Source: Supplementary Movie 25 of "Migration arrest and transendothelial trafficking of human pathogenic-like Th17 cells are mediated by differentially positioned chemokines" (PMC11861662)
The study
The authors sort subgroups of CD4+ memory T cells from healthy donors' blood by the chemokine receptors CCR6 and CCR2, perfuse them over cytokine-activated human endothelial monolayers in flow chambers, and test what individual chemokines and receptors do in the interaction.

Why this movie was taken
It is a representative experiment for one condition; Supplementary Movie 24 is the control-virus counterpart. The monolayer is HUVECs transduced with a lentivirus encoding a CCL2-CXCL9 chimera (CCL2, a CCR2 ligand, joined to the C-terminal tail of CXCL9, intended to hold it on surface glycosaminoglycans), sorted for GFP and activated with TNF-α. The perfused cells are CCR6+(high)CCR2+ CD4+ T cells. Single panel, greyscale DIC, 20× objective, no fluorescent marker shown. Protocol: shear stress 0.75 dyne/cm² for 4 min, then 3 dyne/cm² for 16 min. Printed clock 0:00:00 to 0:20:00; 99 frames in the file, so about 12 s apart if evenly spaced. Scale bar 100 µm.

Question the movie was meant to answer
How do these T cells behave on and around endothelial cells expressing the chimera under flow?

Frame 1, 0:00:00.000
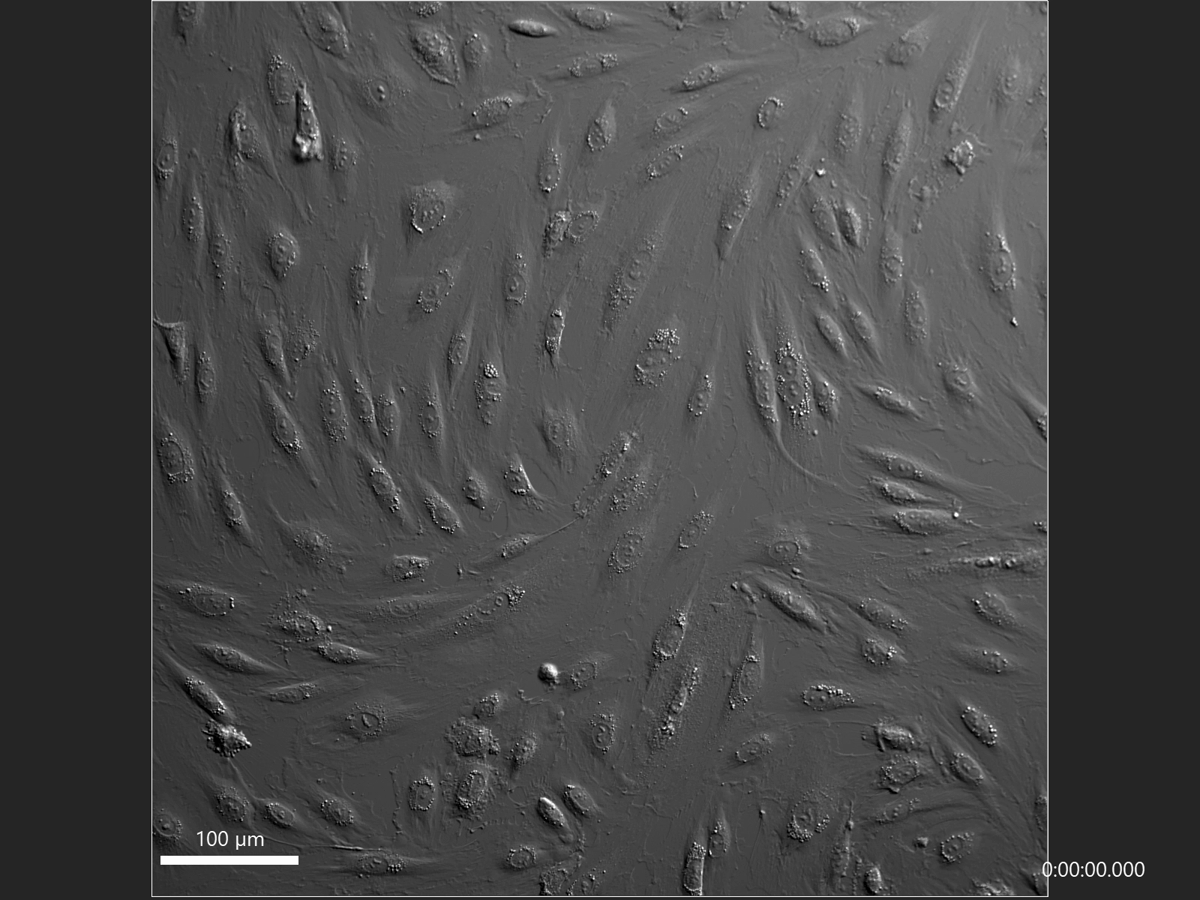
The system is a stand-in for an inflamed vessel wall: a sheet of human endothelial cells over which CCR6+CCR2+ memory T cells are about to flow. From other work, TNF-α makes endothelium display selectins and the integrin ligands ICAM-1 and VCAM-1. T cells tether and roll, then chemokine signalling through their receptors activates integrins, so they arrest, flatten, crawl and may squeeze through to the underside. The endothelium here also makes the CCL2-CXCL9 chimera, whose CXCL9 tail should hold a CCR2 ligand on surface glycosaminoglycans instead of letting flow wash it away. The experiment asks whether that retained signal changes arrest, crawling or crossing. Neither the chimera nor adhesion molecules are visible in DIC, and TNF-α-treated endothelium can make its own CCL2, so the control-virus movie is needed for comparison.

At time zero the endothelium appears continuous and is almost free of T cells. Its spread, elongated cells form locally aligned swirls, with oval nuclei ringed by granules; a few rough, granular cells are probably stressed or dying. One rounded, highly refractile cell sits on the sheet, perhaps an early T cell or a rounded endothelial cell. No accumulation has begun, so this is the baseline.

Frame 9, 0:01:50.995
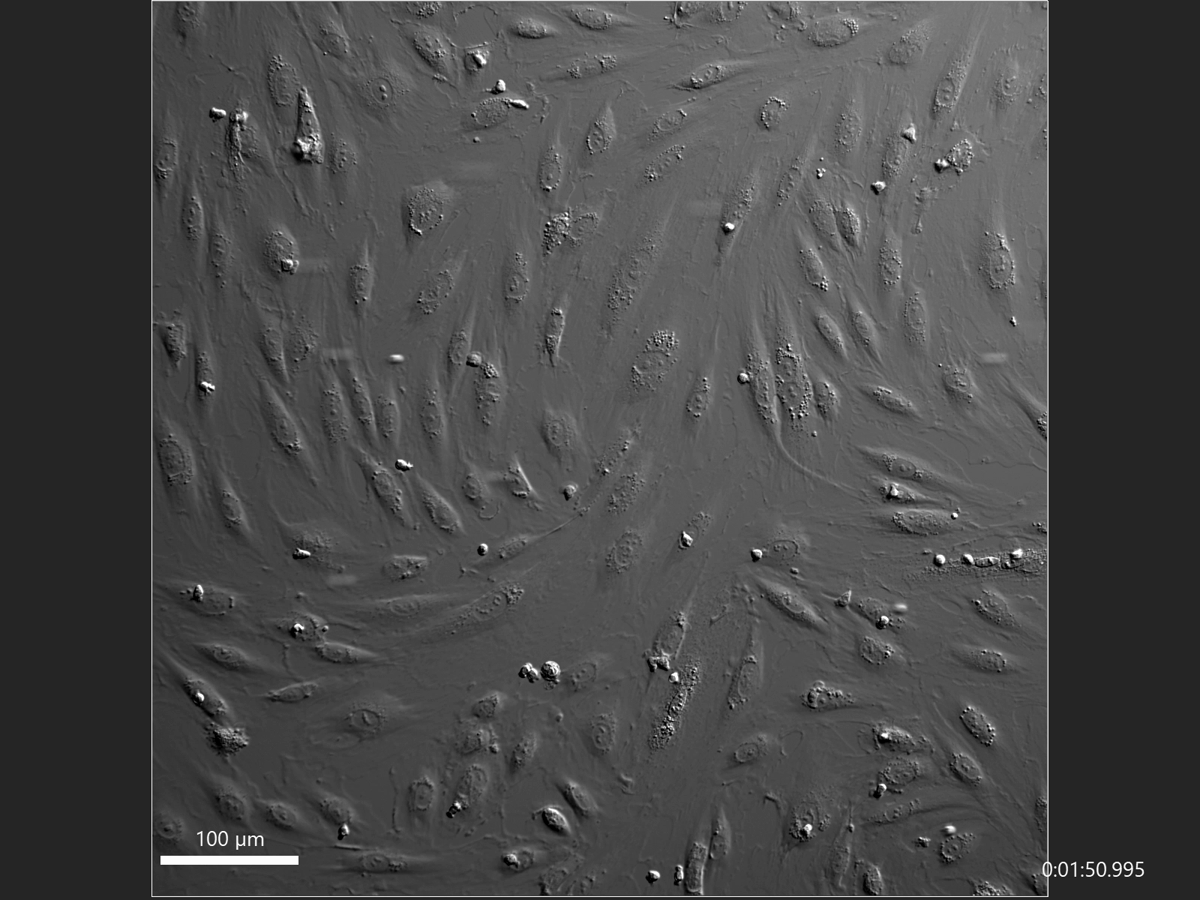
T cells are now leaving the flow and arresting on the endothelium: several dozen small, bright cells have attached in under two minutes, while others still stream past as blurred streaks. If the clock follows the protocol, this is the low-shear phase, when slow flow favours capture. Many hold their position from one frame to the next, so they are firmly adherent, although at least one round cell seen briefly is gone a frame later.

Arrested cells soon change shape. One lands round and elongates within about half a minute; another elongates and shifts roughly 10 µm across the flow axis, so it is probably crawling rather than being pushed. This fits chemokine-triggered integrin adhesion and actin polarization, but TNF-α-induced ligands could contribute, and the chimera's share cannot be judged here. No clear crossing is visible yet.

The rounded cell noted at baseline is about twice a T cell's width and has not moved, so it is more likely a rounded endothelial cell.

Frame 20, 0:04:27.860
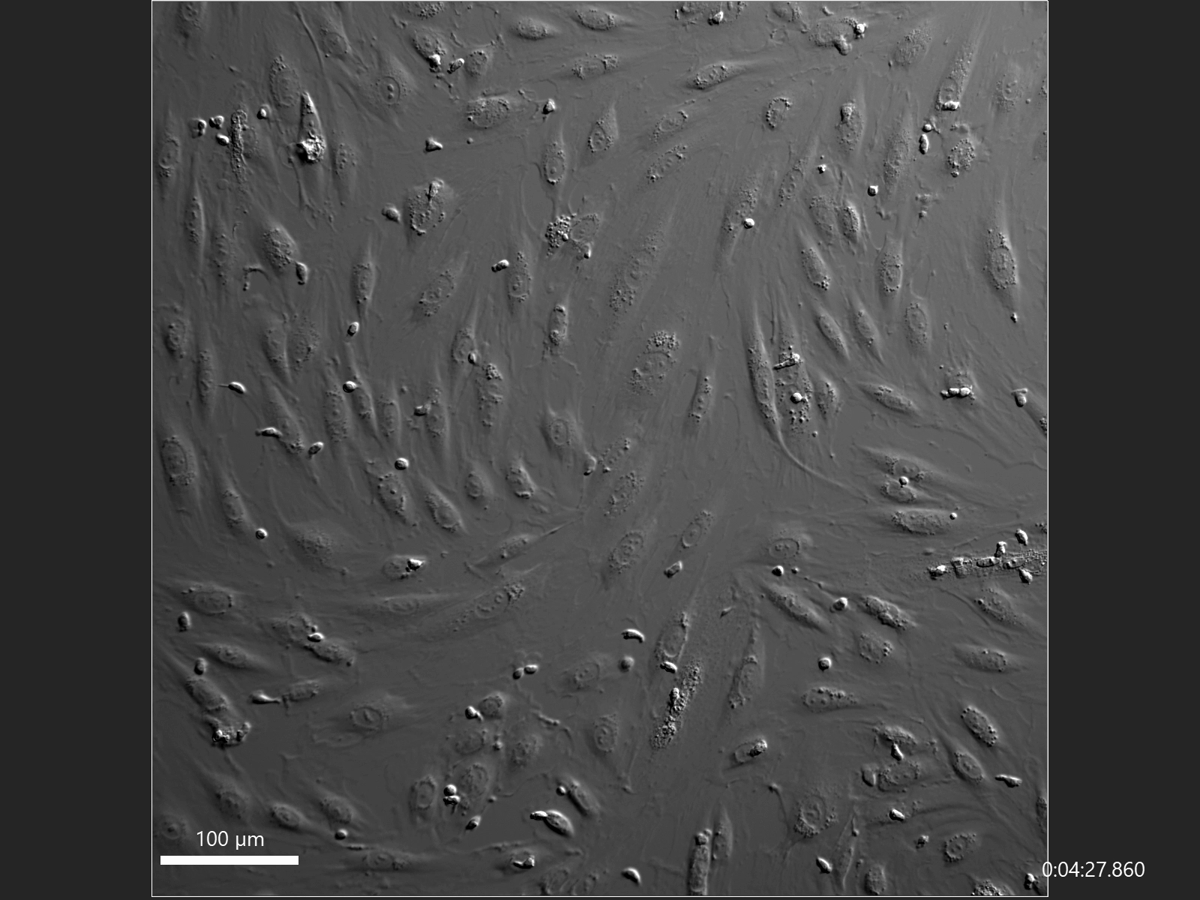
T cell capture continues, adherent cells increasingly crawl, and a few already show what may be the first steps of crossing. Many cells are elongated, bent or comma-shaped, suggesting polarization. One crawled about 30 µm in two minutes, roughly 15 µm/min, then rounded up. At the corner of an endothelial nucleus, a round cell put out a pale lobe while its bright body shrank to a cap, and by 2:33 only a flat, low-contrast body remained there. This fits a protrusion pushed under the endothelium with the cell body following, although extreme flattening on top would look similar. Another cell stretched thin over an endothelial nucleus, faded to a pale disc beside it by about 3:00, then became round and bright again by 4:28. Lost contrast can therefore reverse, and alone it does not prove crossing.

The clock is just past the planned rise to 3 dyne/cm². Streaming cells have been absent since 4:12, but most arrested cells remain, so their bonds have withstood the first seconds if the switch occurred.

The large rounded cell let go between 3:00 and 3:14, before the planned shear step, travelled about 140 µm and was gone by 4:12. It was loosely held and its identity is uncertain; T cells that had gathered against it stayed bound where it had sat.

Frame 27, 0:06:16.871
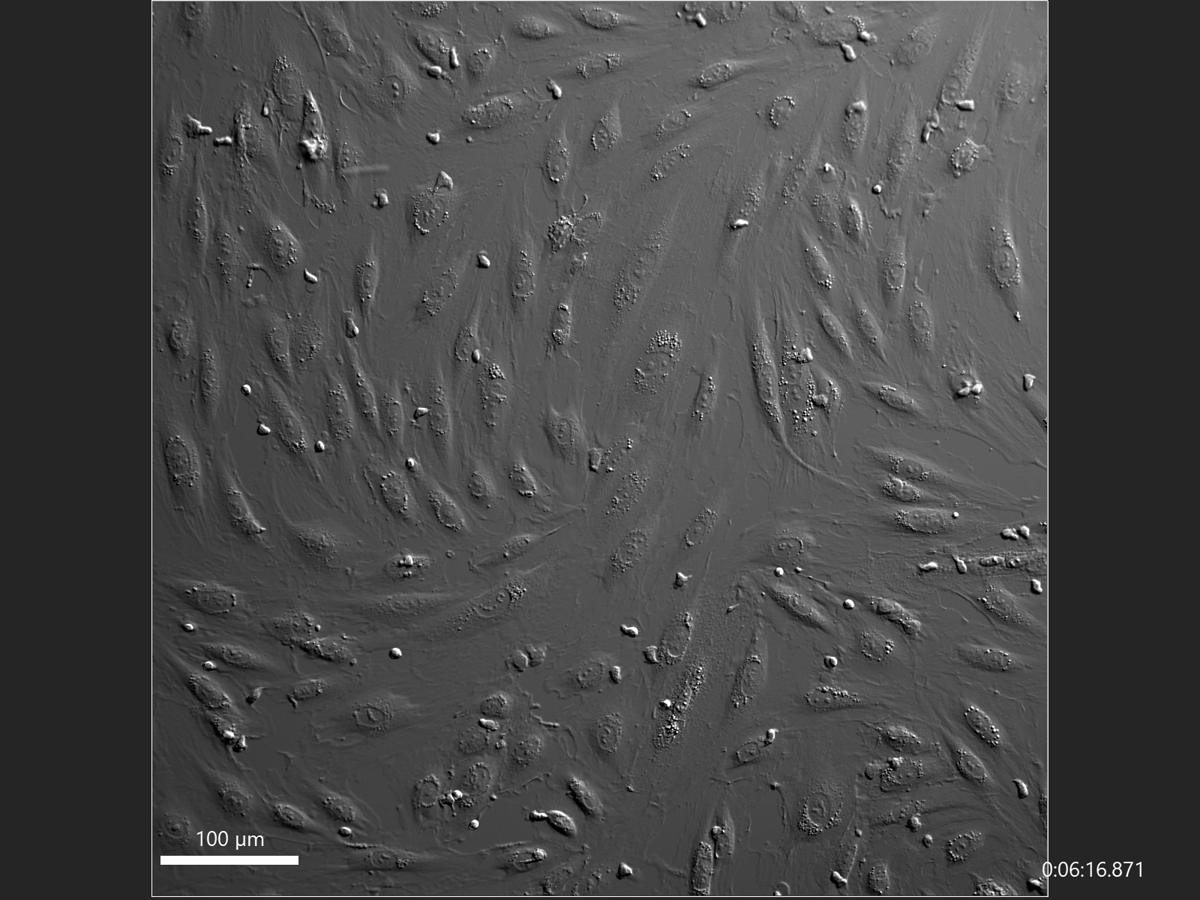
T cells now show the first clear staged sequence of probable crossing. Two neighbouring cells on open endothelium, where the large rounded cell had sat, spread pale lobes while their bright bodies shrank to caps. By 6:17 both are flat, low-contrast bodies almost in place. Detached cells would leave nothing behind, so they probably pushed protrusions under the sheet and drew their bodies after them, although DIC cannot exclude flattening on top. Elsewhere, another cell is reduced to a bright cap on a pale oval, and over one endothelial nucleus a bright spot shrank and vanished within about 45 s, by flattening, crossing or detachment.

Most other T cells stay bound nearly two minutes after the planned shear rise. A cell passing at 4:59 left a streak about four times longer than those of the first four minutes, as a fourfold shear rise would give, so these adhesions probably now bear 3 dyne/cm². Passing cells have become rare: about half a dozen per image before 4:00, but only two clear ones since. The supply of T cells has nearly stopped, so few new arrests can follow.

Some bound cells compact with little displacement, and others crawl 15–20 µm. One round cell appeared in a bare patch at 4:59, then slipped about 35 µm along the flow axis, so its hold is weak.

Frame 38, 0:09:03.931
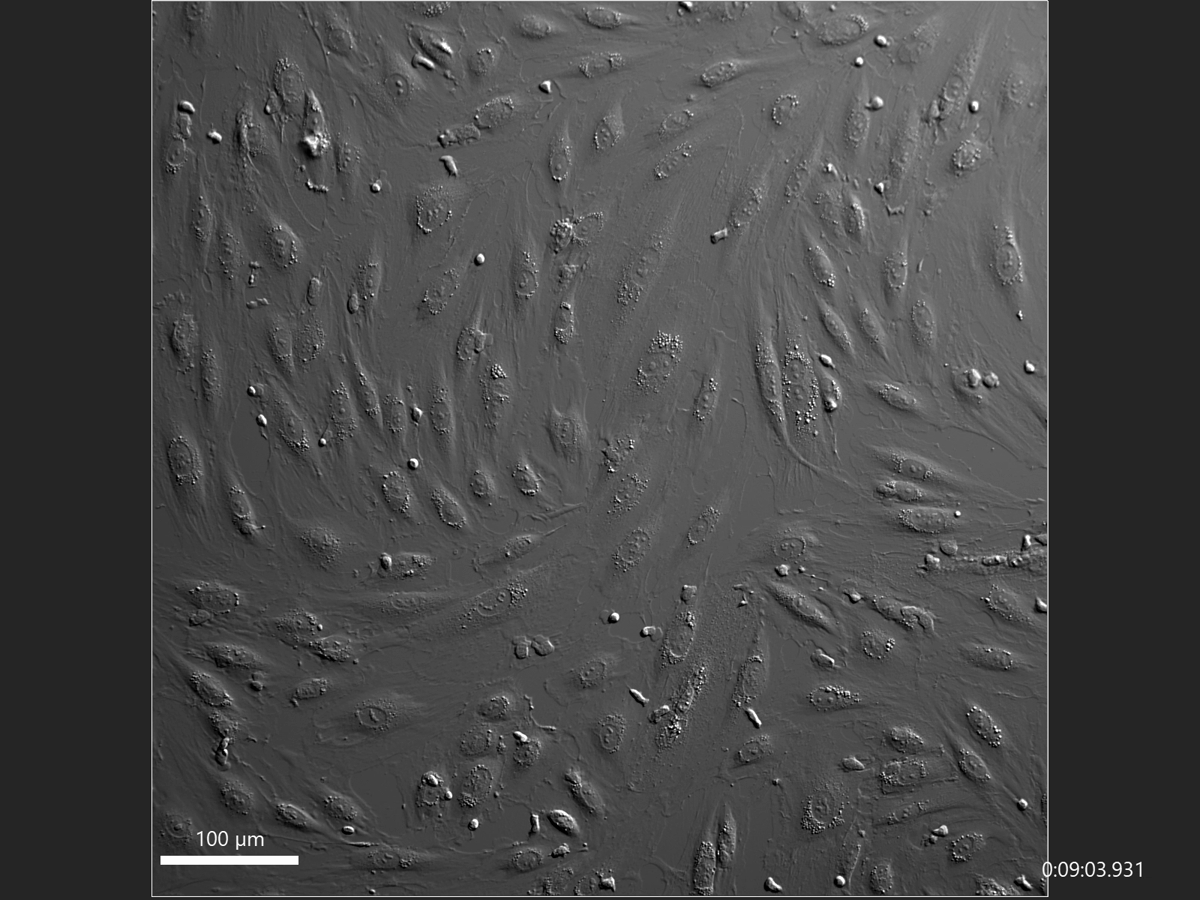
T cells continue to cross, probably, and leave flat bodies behind. Two nearby round, refractile cells held their places, then by about 8:06 had lost their bright edges and become flat, low-contrast patches almost where they had been. Over an endothelial nucleus, another cell shrank to a small cap and vanished by about 8:30. A separate cell that had lain flat beside that nucleus since early in the movie then crept away by about 20 µm, so a flat cell keeps working actin machinery. These cells probably squeezed under the monolayer, although DIC cannot exclude extreme flattening on top.

Cells still on the surface crawl under their own power: two neighbouring elongated cells each travelled about 20 µm, roughly 7–8 µm/min, in nearly opposite directions, which flow alone would not produce. Others rounded up in place.

Bright surface cells have fallen by about a third since 6:17. Flattening accounts for part of this and detachment for some: the weakly held round cell let go between 6:17 and 6:32, and a similar cell appeared about 130 µm farther along the flow axis, slid on and left the field by about 8:06. Whether the retained CCR2 ligand promotes crossing requires the control-virus comparison.

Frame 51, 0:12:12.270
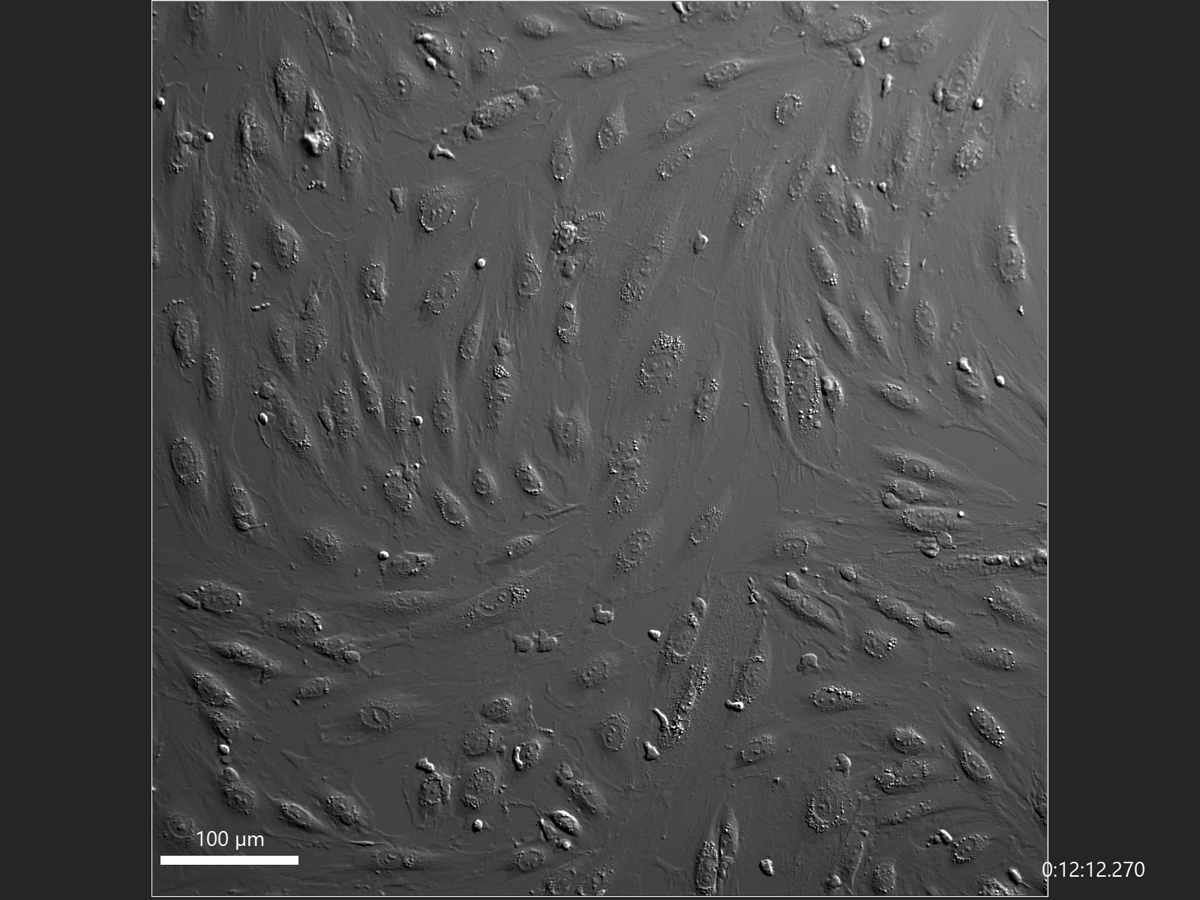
T cells keep crossing the endothelium, probably, in the same recognisable stages as the earlier pair, which strengthens that reading. A round cell on open endothelium put out a faint pale lobe at about 9:04, then spread further lobes while its refractile body shrank to a small cap. By about 11:43 the cap was almost gone, leaving a flat, lobed cell in the same place. The change took roughly two and a half minutes and probably shows the cell pushing a protrusion through or between endothelial cells, then drawing its body under. Beside an endothelial nucleus nearby, two more cells lost their bright edges and became flat bodies, one shifting nearly 20 µm.

Flat cells of this kind persist, including the neighbouring pair that flattened earlier, so much of the continuing loss of bright cells is flattening or crossing rather than detachment.

Other cells are still on top: one bent repeatedly while moving about 25 µm (roughly 8 µm/min), while another round cell barely moved. Arrest therefore does not lead promptly to crossing in every cell; receptor signalling or access to junctions may differ, but DIC cannot show which.

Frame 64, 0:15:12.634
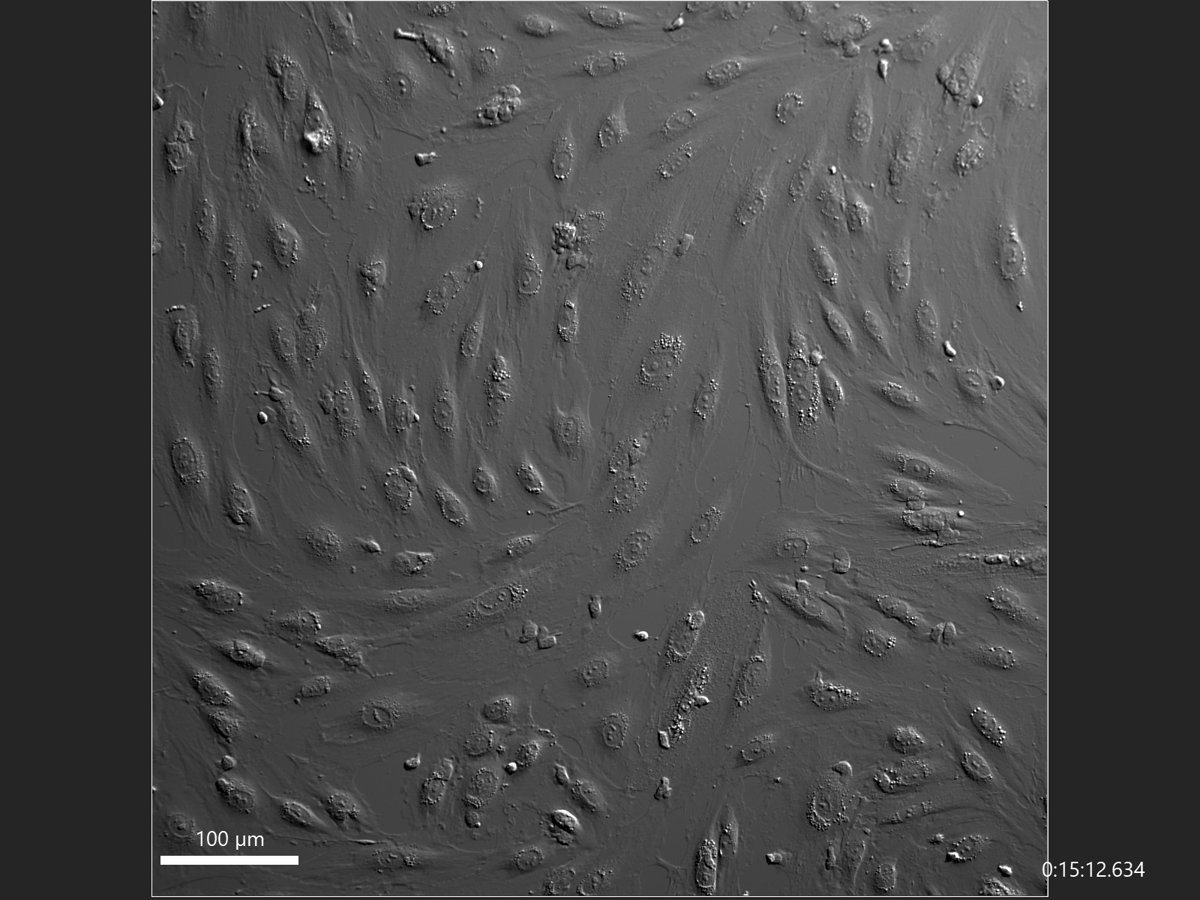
Crawling now leads into probable crossing within a single T cell. One bright, elongated cell crept about 25 µm toward a granular endothelial cell. By 14:44, on reaching it, the T cell had lost most of its refractile edge and become a flat body at the endothelial cell's side. It may have found a junction or permissive spot and pushed under, although burial among the granules could also hide its edge.

Low-contrast T cells remain motile: one slid roughly 15 µm to lie against another granular endothelial cell, while the close pair reshaped but hardly moved. This suggests that probable crossing does not end actin-driven motility. However, the lobed cell that had just passed through the stages of probable crossing curled and then became compact with a stronger edge, so low contrast alone does not prove a cell is underneath.

Some cells still crawl on top, one about 30 µm in three minutes, while a few round cells stay nearly still. The population therefore remains split among arrested, searching and probably crossed cells, without revealing how much the chimera contributes.

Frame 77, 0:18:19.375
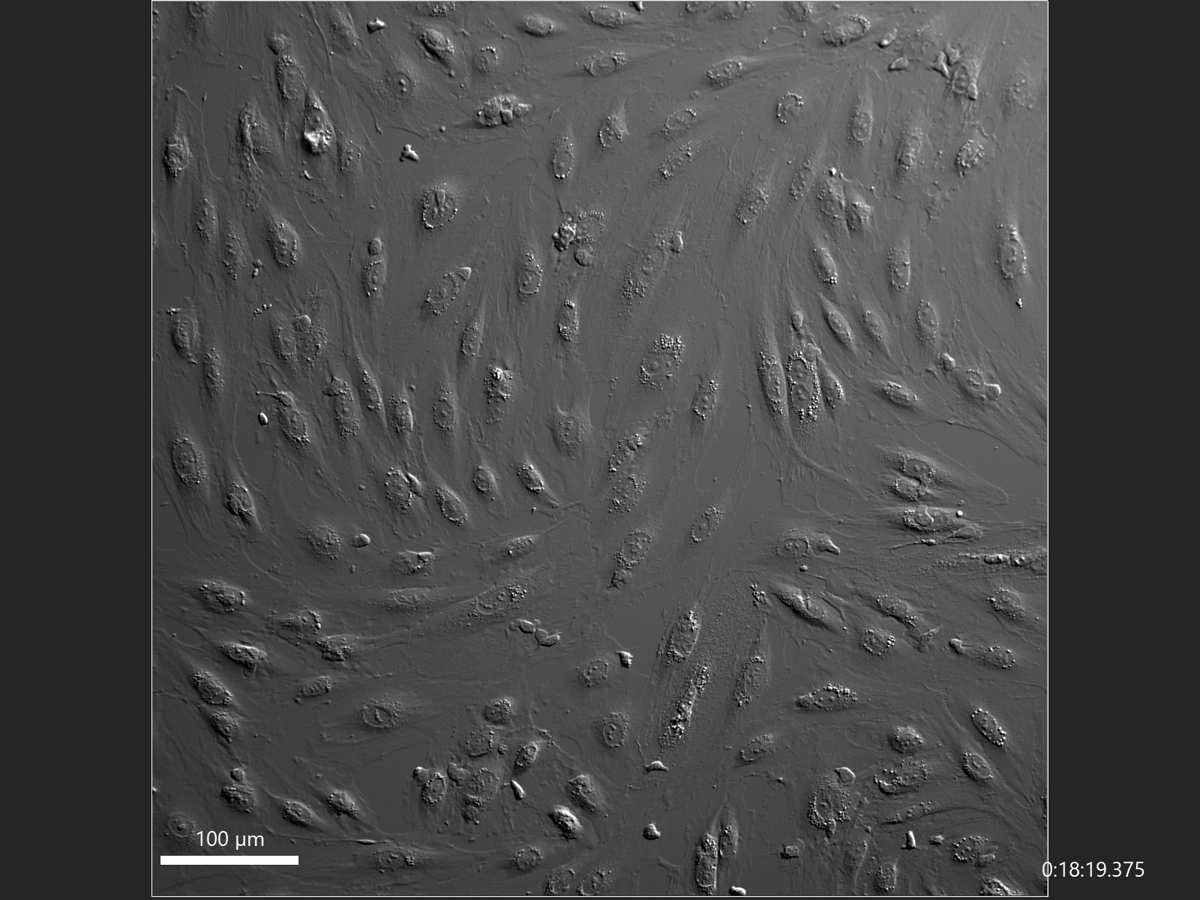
T cells remain motile after losing their refractile edge, which supports continued migration under the endothelium. The T cell that flattened in stages on open endothelium and then compacted lost contrast again over about the first minute, then crept up to the tail of a granular endothelial cell, about 30 µm in all (roughly 9 µm/min). One T cell can thus be followed from round arrest, through flattening, to low-contrast migration, so it probably crossed and kept moving beneath the sheet. In other work, T cells that have crossed also crawl flattened between endothelium and substrate (PMC5810271). Near another endothelial nucleus, two bright round cells became flat bodies almost in place, also consistent with crossing.

The reverse change limits that inference: a rather dim, ragged cell crawled about 30 µm and became brighter and more compact. It was probably flattened on top, or it re-emerged, and DIC cannot decide.

Other cells keep searching on the surface about 14 minutes after the planned shear rise. One bright cell turned partway through a 20 µm path, and another crawled off the tip of a granular endothelial cell. A few round cells stayed put, so firm arrest still does not guarantee crossing.

